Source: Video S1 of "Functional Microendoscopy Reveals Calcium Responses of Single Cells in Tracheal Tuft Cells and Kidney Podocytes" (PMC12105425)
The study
The authors build a thin (360 µm) multicore-fibre microendoscope with a GRIN lens and use it to record fluorescent signals from single cells in mouse organs and in cultures, including the trachea, a narrow tube that larger probes cannot enter.

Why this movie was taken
It is the in situ (post-mortem, within 20 min of death) test in the trachea. The trachea was cut open ventrally and held open, so there is no breathing movement. Tuft cells, the chemosensory cells of the airway lining, express the calcium sensor GCaMP3 (TRPM5-Cre; brighter when calcium rises). A 4 µl droplet of 10 mM denatonium benzoate, a bitter substance, is put on the tissue; the authors added a stimulation indicator to the video. Single greyscale panel, one channel (475 nm excitation). The fibre-core pattern was removed by interpolation and a per-frame background subtracted; effective resolution about 4.6 µm. Recorded at 4.3 frames per second and exported for real-time viewing, so many file frames are repeats. No clock is printed. Scale bar 20 µm.

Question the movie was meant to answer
Does the calcium signal of individual tuft cells change when denatonium is applied, and if so when, where and for how long?

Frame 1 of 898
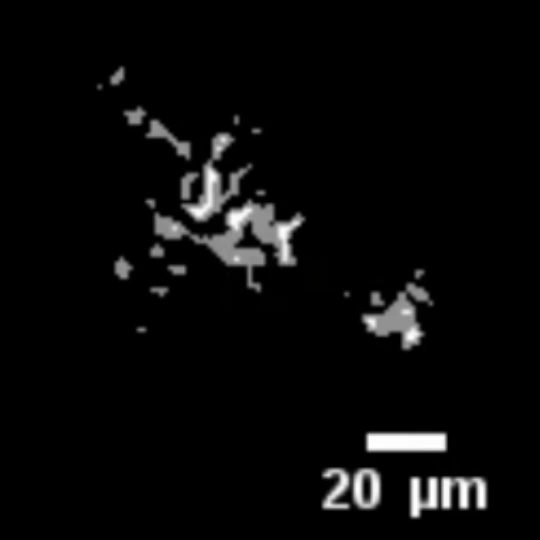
The tracheal lining is shown at what is probably rest, with GCaMP3 reporting calcium only in its tuft cells. These sparse sensory cells sit among ciliated, secretory and basal cells, which carry no sensor and so stay dark. From other work, bitter substances bind Tas2r receptors on tuft cells. The G protein and PLCβ2 then generate IP3, calcium leaves the endoplasmic reticulum, and TRPM5 opens and depolarizes the cell. The cell releases acetylcholine, which speeds ciliary clearance and, in a living animal, excites nearby sensory nerve endings that trigger protective breathing reflexes. Denatonium will test whether the calcium step still works shortly after death, in tissue cut off from blood flow and central reflexes.

No stimulation indicator is visible, so I take this signal as the baseline. An isolated patch about 15 µm across is a plausible single tuft cell; the larger group, some 40 µm away, may hold several cells whose outlines merge. Their brighter spots could reflect more sensor, better focus or higher resting calcium, and one frame cannot separate these. The thin branches are finer than the 4.6 µm resolution and background subtraction can fragment dim signal, so I would not read them as cell processes.

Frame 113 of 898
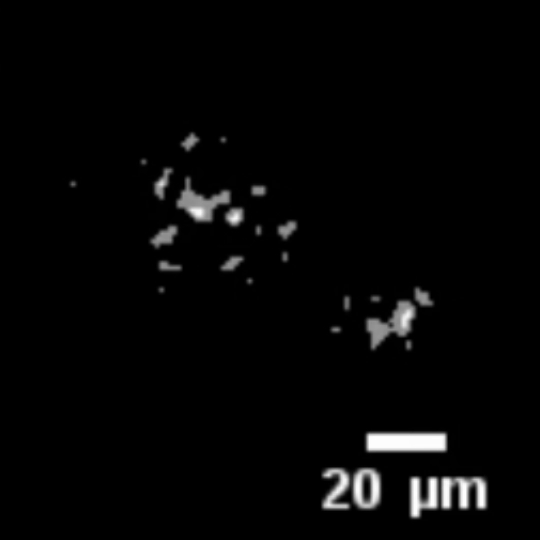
The tuft cells appear to be still unstimulated, with no indicator shown, and none gives a sustained calcium rise. The larger group loses about half its signal in a single step, between the first recorded image and the next, then stays nearly level until about frame 45. It settles about a third lower from frame 51 on, flickering from image to image. Two bright spots at its centre, about 7 µm apart, keep returning in the same places, so they probably mark real cell bodies, while the surrounding patches come and go near the detection limit.

The isolated patch does not share the first drop, but it too ends about a third lower. A halving within one image is too abrupt for bleaching and is probably flicker that erased the dimmest areas. The slower loss at both sites fits GCaMP3 bleaching under illumination, or resting calcium settling after handling; one channel cannot separate these. Frame 1 was therefore a poor baseline, and the later, lower level is a better reference for denatonium.

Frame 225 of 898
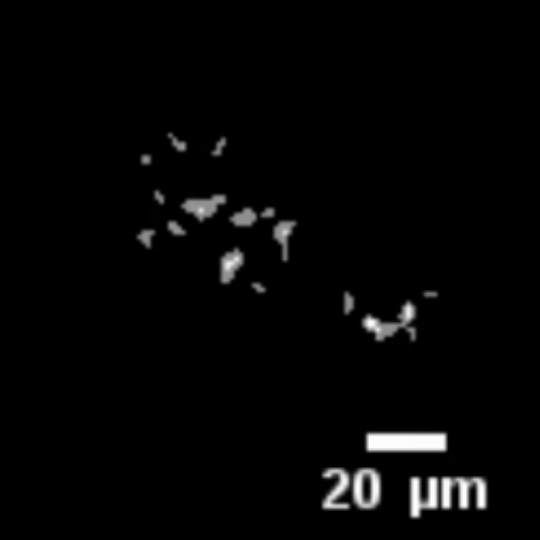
The tuft cells still appear unstimulated: no indicator is shown, and no cell holds a calcium rise through the interval. Near frame 150 both groups briefly brighten and spread, but they are back near their earlier level by frame 169. Cells tens of micrometres apart rose together, along with specks in otherwise dark tissue, which fits a shift in illumination or background subtraction better than calcium release. A brief shared calcium rise cannot be excluded, but Tas2r responses in isolated tuft cells usually last many seconds.

A spot about 11 µm from the central pair is clearer by frames 206 and 225. It was faint earlier and bright in the flash, so it is probably a third dim cell near the detection limit. The isolated patch repeatedly shows two bright points about 10 µm apart, so my single-cell reading is less secure; it may be two neighbouring tuft cells.

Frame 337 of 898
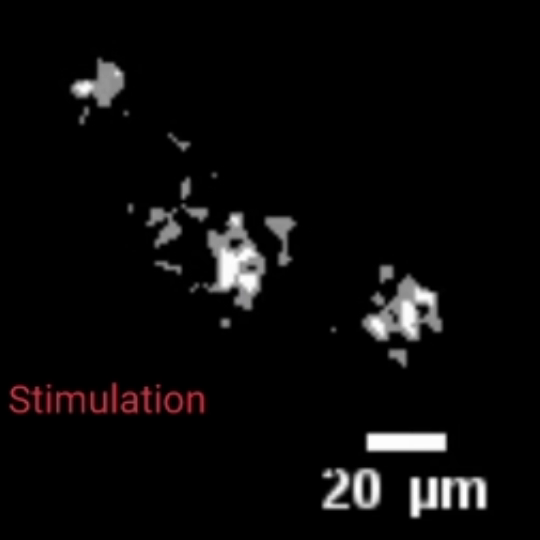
Several tuft cells now raise their calcium and hold it, probably in response to denatonium. The stimulation indicator comes on at frame 261. The larger group and the isolated patch had already sunk to a low in the half second before that, so this dip is probably flicker and not an effect of the droplet. The most distant site, almost 60 µm from the responding part of the group and nearly dark before, emerges first, as a dim patch by 283 to 293. By 301 the group's side facing the isolated patch brightens strongly. Its main body lies exactly where the third dim cell was seen at rest, and a second body appears 7 µm away. The isolated patch rises last, around 309, still around its two bright points.

The order need not reflect sensitivity, because a cell that was visible at rest must rise further to stand out. A lag of about one second fits the droplet spreading, denatonium crossing the mucus, and IP3 building up before calcium is released. Unlike the frame 150 flash this rise persists, and the two central spots seen at rest do not brighten, which argues against a uniform illumination change. In explanted tracheae, denatonium raises GCaMP3 in TRPM5 cells and a Gβγ inhibitor abolishes the response [PMC9246383], which supports a receptor effect. Without a vehicle droplet here, a mechanical response or focus shift remains possible.

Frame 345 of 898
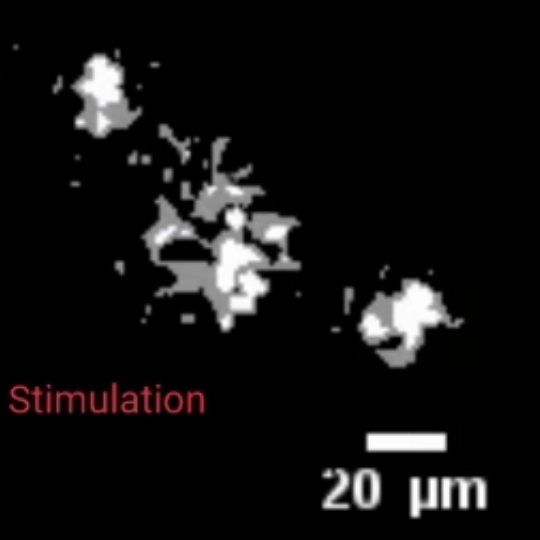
The tuft cells report an abrupt further rise in GCaMP3 signal at all three responding sites, but a shared optical or background shift probably causes most of it, on top of the continuing denatonium response. The cells facing the isolated patch stay bright and enlarge, the isolated patch fills in, and the most distant site turns from mostly dim to bright. Cells in the larger group that had looked weak at 337 now show bright cores, as they also did in the flash near frame 150, before any denatonium.

The sites span about 100 µm yet rise together within one recorded image, about a quarter of a second. In mouse trachea, calcium waves set off by tuft cells travel at 2 to 16 µm per second [PMC10396310], far too slow to link them. A shared droplet could drive each cell independently, but hardly in one step. Calcium release adding to the response is possible beneath the shift, and persistence will help decide.

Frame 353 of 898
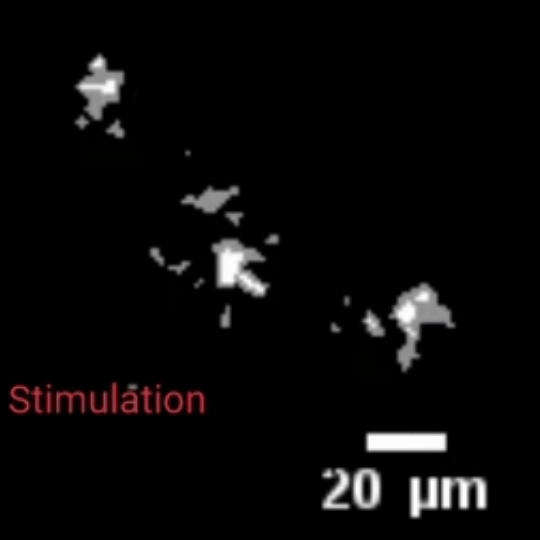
The tuft cells drop back from the sharp peak but keep an elevated GCaMP3 signal at the three sites, so the slower response, probably to denatonium, continues. The cells of the larger group that face the isolated patch stay brightest, the isolated patch keeps its bright core, and the most distant site returns to mostly dim with a small bright centre.

The peak lasted one recorded image and collapsed at all sites in the next, and the specks in dark tissue largely vanished with it. GCaMP3 itself might partly follow so fast a fall; in heart muscle cells its signal decays over about 220 to 245 ms [PMC4630588]. But bitter responses run through stores and pumps over seconds, and separate cells would hardly fall in step, so the synchrony fits a brief optical or background shift better. The outer cells of the larger group that seemed to join at the peak are again dim fragments, so a delayed response in them is not supported.

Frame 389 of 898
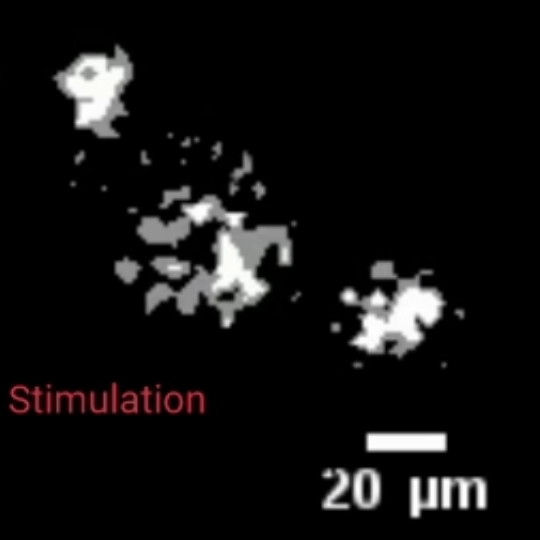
The tuft cells keep their raised GCaMP3 signal at all three sites through frame 383, so the response, probably to denatonium, is sustained. The sites also diverge. The most distant site, almost dark before the stimulus, nearly doubles its signal between about 367 and 381, while the cells of the larger group facing the isolated patch decline to a small bright core and the isolated patch stays level. Opposite courses over about half a second are not what a shared illumination change would give. They fit separate calcium signals in separate cells, although dim areas slipping below the detection limit exaggerate the fall.

By frame 389 all three sites jump together within one recorded image. The distant site fills in most, and weak cells across the larger group reappear. Sparse tuft cells so far apart are unlikely to synchronize this tightly through diffusing acetylcholine, and specks appear in dark tissue again, as at 150 and 345. A shared optical or background shift is therefore the likelier main cause of the jump. A real rise, perhaps strongest at the distant site, remains possible if the brightness persists.

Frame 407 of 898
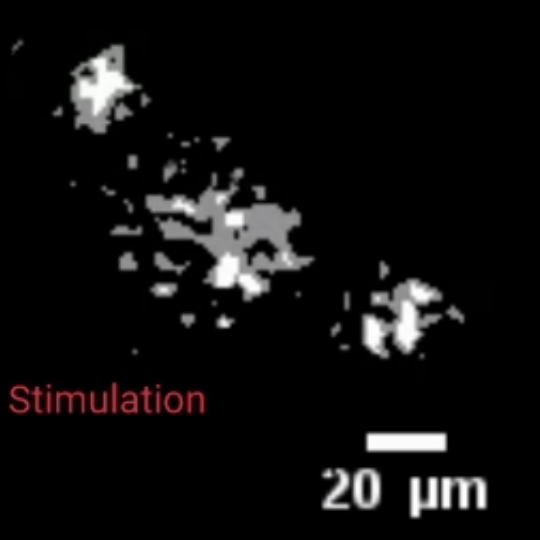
The tuft cells hold their raised GCaMP3 signal longer than after the frame 345 flash, so the denatonium response may have strengthened as well as persisted. At frame 398 all three sites are still bright. By 407 the most distant site and the isolated patch have smaller bright cores, while dim signal still spreads across the larger group.

This slower, uneven decline makes a real calcium component at 389 somewhat more plausible than I suggested. From other work, sustained Tas2r responses combine store release with later calcium entry and removal by pumps. However, specks persist in otherwise dark tissue, so a longer-lasting optical or background shift could still lift dim cells above the detection limit.

As its signal contracts, the isolated patch again separates into two bright bodies about 8 µm apart, supporting two neighbouring tuft cells. The larger group's changing dim network is too unstable to read as newly recruited cells or a spreading wave.

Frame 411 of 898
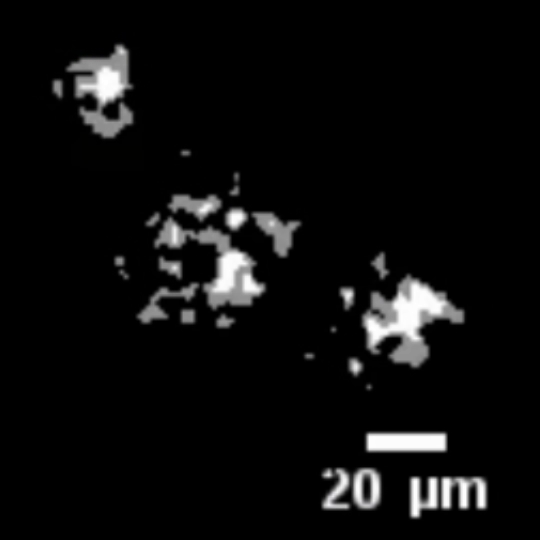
The tuft cells keep their GCaMP3 signal raised at all three sites as the stimulation indicator switches off, just after frame 407. Denatonium has probably not left: no wash is described, so the droplet can stay on the mucosa and keep Tas2r receptors occupied. Sustained signal here is therefore not evidence that calcium outlasts the stimulus.

By 411 the dim network across the larger group breaks up, while the bodies facing the isolated patch stay bright and broaden slightly. The distant site shrinks to one compact core. Many specks in dark tissue also vanish, so part of the spread at 407 was probably a background shift. Even so, the distant site stays about 1.5 times as strong as at 381, just before the jump at 389, and the isolated patch and the facing bodies about twice as strong. This supports a strengthened response.

The isolated patch instead spreads, and its two bodies merge again. Opposite changes do not fit uniform dimming alone; local calcium fluctuation is possible, but this is a single new recorded image and may be flicker.

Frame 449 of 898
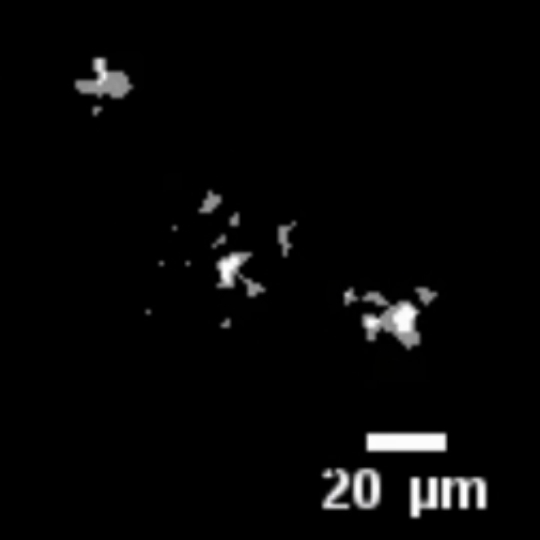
The tuft cells keep a high GCaMP3 signal for a while after the indicator goes off, then lose much of it abruptly. Through frame 443 the distant site and the isolated patch stay broad and bright, at about twice their level before the jump at 389, while the larger group's weaker cells reappear and fade. The contraction at 411 was therefore flicker, not the end of the raised phase, and so was the merging of the isolated patch's two bodies. A level held for about two seconds makes a genuine strengthening of the calcium response since 389 more likely.

By 449 all three sites shrink together within one recorded image, and most specks in dark tissue vanish. Pumps returning calcium to the stores and out of the cell should dim the sensor more gradually, so a shared optical or background shift probably sets this speed. Real calcium decline may lie beneath it.

The distant site, almost dark before stimulation, still shows a dim patch with a small bright point, so some response probably persists. Whether it recovers or fades will help separate a dip from true termination.

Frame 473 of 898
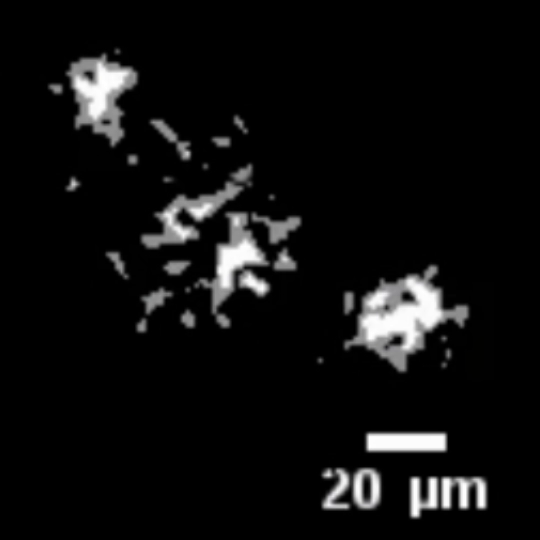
The tuft cells recover their high GCaMP3 signal at all three sites, so the drop at 449 was a dip, not the end of the response. Signal is still low at 457, when the larger group is down to little more than the two responding bodies that face the isolated patch. Their persistence in the dip, when the spots that were brightest at rest have nearly vanished, suggests that their calcium is still raised. Signal then climbs through 465 to 473, where the isolated patch fills to about 20 µm across and its bodies merge. The distant site, almost dark before stimulation, turns mostly bright again, the strongest sign that its cells can still raise calcium, probably with denatonium still present.

The rise spans two recorded images, which GCaMP3 could follow. But separate cells rarely recover in step, and dim fragments return across the larger group, so a shared optical or background shift probably contributes. Those fragments cluster around and between the responding sites while outlying tissue stays mostly dark. They could be weakly active cells or scattered light, so I would not count new responders.

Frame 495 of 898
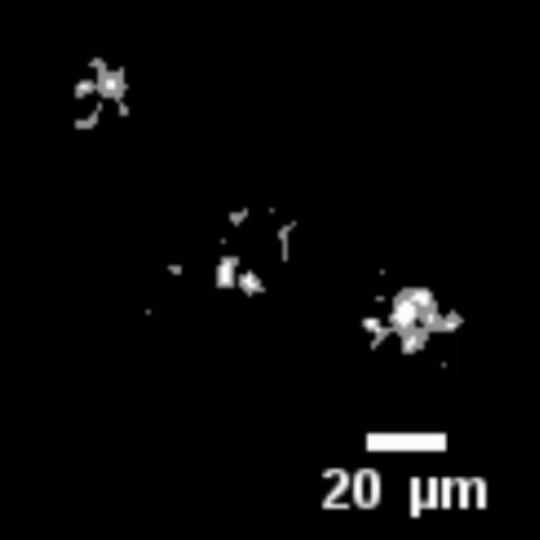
The tuft cells hold their high GCaMP3 signal through most of this interval, then all three sites drop together, much as at 449. After a small sag at 480, the isolated patch reaches its largest extent so far at 484 to 491, the distant site is broad and bright, and weak cells across the larger group form a connected dim network. Frames 484 and 491 look like the same recorded image, so the collapse by 495 takes one recorded step, roughly a quarter of a second. Separate cells are unlikely to clear calcium that fast and in step, so a shared optical or background shift probably dominates. Because dim signal is cut off at the detection limit, even a modest drop would erase the weak cells.

In the larger group the two responding bodies that face the isolated patch remain, about 7 µm apart and well above their resting level, as do small bright points at the distant site, almost dark before denatonium. Some response therefore probably persists. This second dip resembles the first, so it does not yet show that the response has ended.

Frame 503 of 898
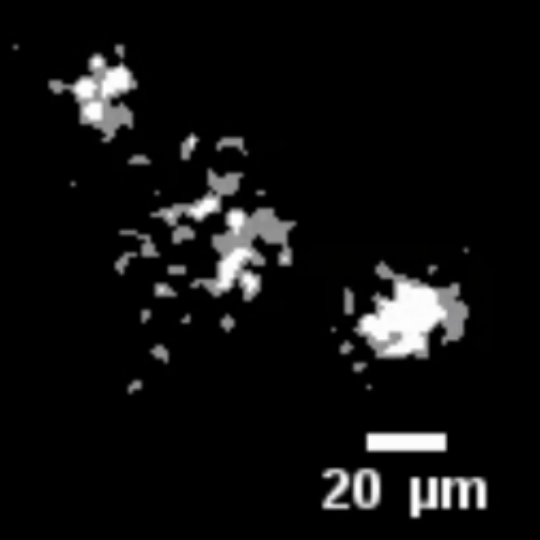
The tuft cells regain their high GCaMP3 signal at all three sites, so the second drop, like the one at 449, did not end the response, which probably continues with denatonium still on the mucosa. The isolated patch refills into one bright mass more than 20 µm across. The distant site, almost dark before stimulation, goes from a small core to four bright points 6 to 8 µm apart. Two of these lie near spots seen at 495, but the spacing is too close to the resolution to count cells.

GCaMP3 could brighten this fast, over one recorded image, but separate cells dropping and recovering in step twice suggests a shared optical or background shift over a maintained calcium rise. The two responding bodies that face the isolated patch stay in place, arguing against large tissue movement. The bright spot about 12 µm from them is one of the two spots already visible at the group's centre before denatonium; its return in the same place shows a cell that stayed dim, not a new responder. Specks scattered through dark tissue support the shift, so I would not count new responders among them either.

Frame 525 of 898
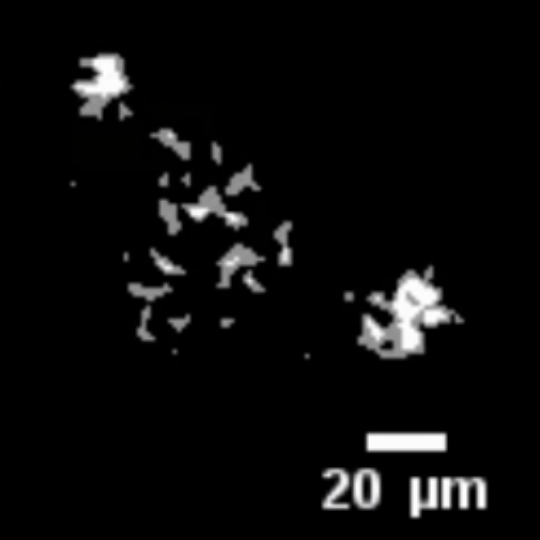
The tuft cells keep a raised GCaMP3 signal at the isolated patch and the most distant site, so the response, probably to denatonium, continues without another shared collapse. The distant site, almost dark before stimulation, stays bright throughout and ends as a compact mass. The isolated patch shrinks from its level at 503 and by 525 breaks into bright parts, but stays well above its pre-stimulus level.

The larger group behaves differently. Its cells facing the isolated patch stay bright through 521, then by 525 fade to dim patches with small bright cores, while the distant site barely dims. A uniform illumination or background shift alone would not explain this, so local calcium differences, or a slight local focus change, become more plausible. But the drop spans probably one recorded image, and the group has flickered this much before, so I would not call its response ended. Its scattered dim fragments keep changing place and do not identify new responders.

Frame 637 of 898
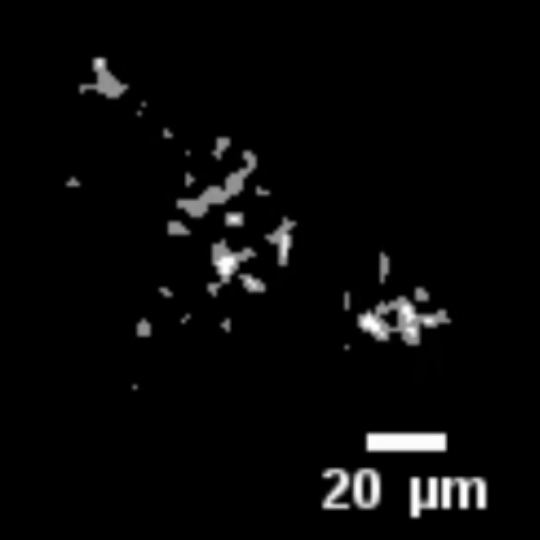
The tuft cells settle to a lower but sustained GCaMP3 signal, so the response, probably to denatonium, is running down in steps and has not clearly ended. After a shared dip near 555, the most distant site holds a plateau at about half its earlier strength from 561 to about 623, without a steady fall. The isolated patch loses less, to roughly two thirds to three quarters of its earlier level. In the larger group, the cells facing the isolated patch brighten again and recover most by 607, so their fade at 525 was flicker.

From about 629 to 637 all three sites sag. By 637 the distant site is a small dim patch with one bright point, and the isolated patch separates into bright parts. Because the sites sag together this may be another brief dip. The lower plateau lasted two seconds and is more informative: it fits pumps removing calcium as receptors desensitize or stores partly empty with denatonium probably still present. Bleaching or focus drift could lower it too.

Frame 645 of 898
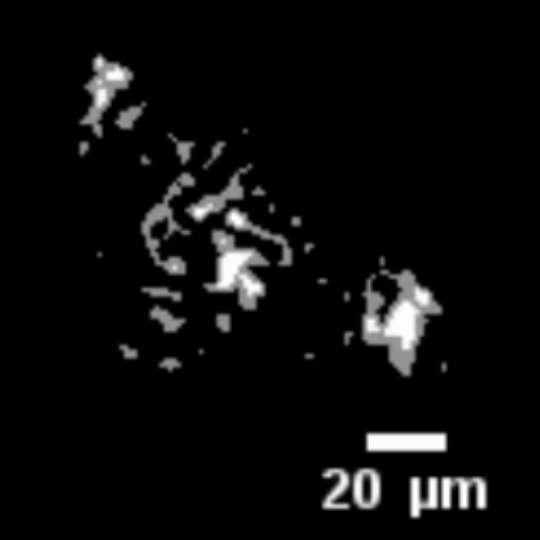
The tuft cells brighten again at all three sites, so the response, probably to denatonium, has not ended. The most distant site, almost dark before stimulation, goes from a dim patch with one bright point to a larger patch with several bright parts. It returns to the plateau it held before the sag, so 637 was mainly another dip.

The rebound takes one recorded image, and dim fragments reappear around the larger group, so a shared optical or background shift likely contributes, as at 473 and 503. It is not uniform, however. In the isolated patch, the body farther from the group expands strongly while the nearer one does not, and in the group the cells facing the patch brighten as a spot beside them fades. Independent calcium fluctuations in neighbouring cells could do this, but so could flicker or a slight focus change.

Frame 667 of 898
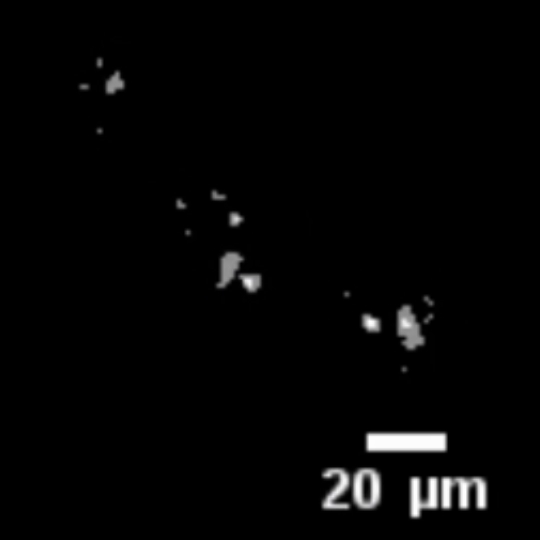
The tuft cells lose the signal they regained at 645, so that rebound was brief and the response is probably waning. By 667 all three sites are lower than in any dip since the response developed, well below the lows at 449 and 495. The fall is spread over three recorded images, and the sites do not follow one course. The isolated patch contracts mainly by 652, the larger group's responding bodies over all three images, and the distant site brightens slightly at its centre at 660 before shrinking.

GCaMP3 could follow a calcium decline over this time as pumps clear the cytosol. A shared background shift may contribute to the last step. The distant site is now a small dim patch without the bright point it kept in earlier dips, which modestly supports real decline there.

What remains approaches, but does not match, the pattern at rest. The isolated patch is down to its two bodies about 9 µm apart, at about their resting level. In the larger group, though, the two bodies that responded to denatonium still outlast the central spots that were brightest at rest, so a little of their response probably remains. The farther body's expansion in the isolated patch at 645 did not last, so it was probably flicker.

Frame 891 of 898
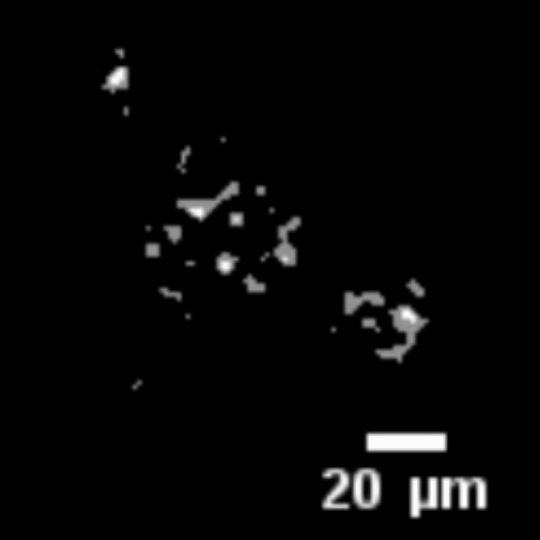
The tuft cells let the denatonium-associated signal run down, then flicker at a lower level without a clear second response. They still brighten together at 675 and 689, but from 699 to 745 the distant site is nearly dark, and at 742 it is undetectable for the first time since it responded. The isolated patch is back at its resting level, and the responding bodies are only slightly above theirs. This fits calcium being pumped back after a response of about 13 s, though bleaching or focus loss could deepen the fall.

A patchy brightening starts abruptly at 749, with no indicator, and lasts about two seconds. It is strongest in cells across the larger group that took little part in the main response. The distant site reaches at most about a quarter of its earlier strength. Shared lows interrupt it at 779 and follow at 817 to 831 and 863 to 871, so an optical or background shift contributes here too. At 854 the larger group and isolated patch are bright with the distant site almost dark. At 891 the distant site shows a small bright body, in a part that was also bright during the main response.

After 817 the larger group averages no more than before the stimulus, so these last changes are mostly within resting flicker. Around 749 to 811, weak late calcium activity or refocusing remains possible, and the movie cannot separate them.

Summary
Tracheal tuft cells sense bitter substances. In other work, Tas2r receptors drive IP3-dependent calcium release, and TRPM5 then depolarizes the cell. Here GCaMP3 reports only the calcium step. Times assume 30 file frames per second, inferred from the repeated frames.

Before stimulation, the signal halved after the first recorded image, then sank slowly, probably partly through bleaching, apart from a shared one-image flash at 5 s. The indicator was on from 8.7 s (frame 261) to 13.6 s (407). The distant site emerged first, at 9.4 to 9.8 s. Two bodies of the larger group facing the isolated patch followed at 10 s, one of them a cell faintly visible at rest. The isolated patch, 100 µm from the distant site, rose at about 10.3 s. From 13 s the signal roughly doubled again at the distant site and isolated patch. One-image jumps and dips shared by all sites (345, 449, 495) were probably mainly optical. A lower plateau held from about 18 to 21 s, and signal was near rest by 23 to 25 s (699 to 742). A weak, patchy brightening followed at 25 to 27 s, then flicker.

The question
The movie answers this largely, but not for strictly single cells. Tuft-cell signal rises after denatonium at three sites: two bodies of the larger group, the isolated patch and the distant site. The rise begins roughly 0.7 to 1.6 s after the indicator appears (283 to 309) and lasts about 13 s, outlasting the indicator. The distant site is the strongest evidence: almost dark before, with only faint fragments in its place (frames 1, 27, 149). The group's two brightest resting spots did not rise at first, which argues against simple brightening of the whole field. In explanted tracheae, 10 mM denatonium raised calcium in 83 of 86 TRPM5 cells [PMC10396310], and a Gβγ inhibitor abolished the response [PMC9246383]. The in vivo companion movie also brightens at the indicator and then decays slowly, and its cell shares flicker with the background. With no vehicle droplet, clipped dim signal and clusters near the resolution limit, this movie alone cannot prove bitter specificity, precise amplitudes or single-cell responses.

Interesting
1. Tuft cells may differ in time course. Between 361 and 381 the distant site rises while the group's bodies decline, and the isolated patch peaks about 3 s later (485 to 503) than the distant site (389 to 441). Receptor level, droplet access or focus could explain this. Confidence is moderate for the difference, low for the cause. Test: repeat doses with uniform perfusion and a calcium-insensitive reference dye, then stain for Tas2r and TRPM5.

2. The signal runs down by 742 although the droplet probably remains. This could be receptor desensitization, store depletion or energy failure after death, besides bleaching. Confidence is low to moderate. Test: give a second denatonium dose, then ATP or ionomycin, in fresh and aged tissue, with unstimulated bleaching controls.

3. Cells across the larger group that took little part in the main response brighten late (749 to 811). Spontaneous activity, acetylcholine from neighbours, or focus drift are possible; tuft cells do respond to acetylcholine with a calcium rise [PMC10396310]. The small body at the distant site at 891 lies where that site was already bright, so it needs no new cell. Confidence is low. Test: record longer at higher resolution, with muscarinic blockers and vehicle.

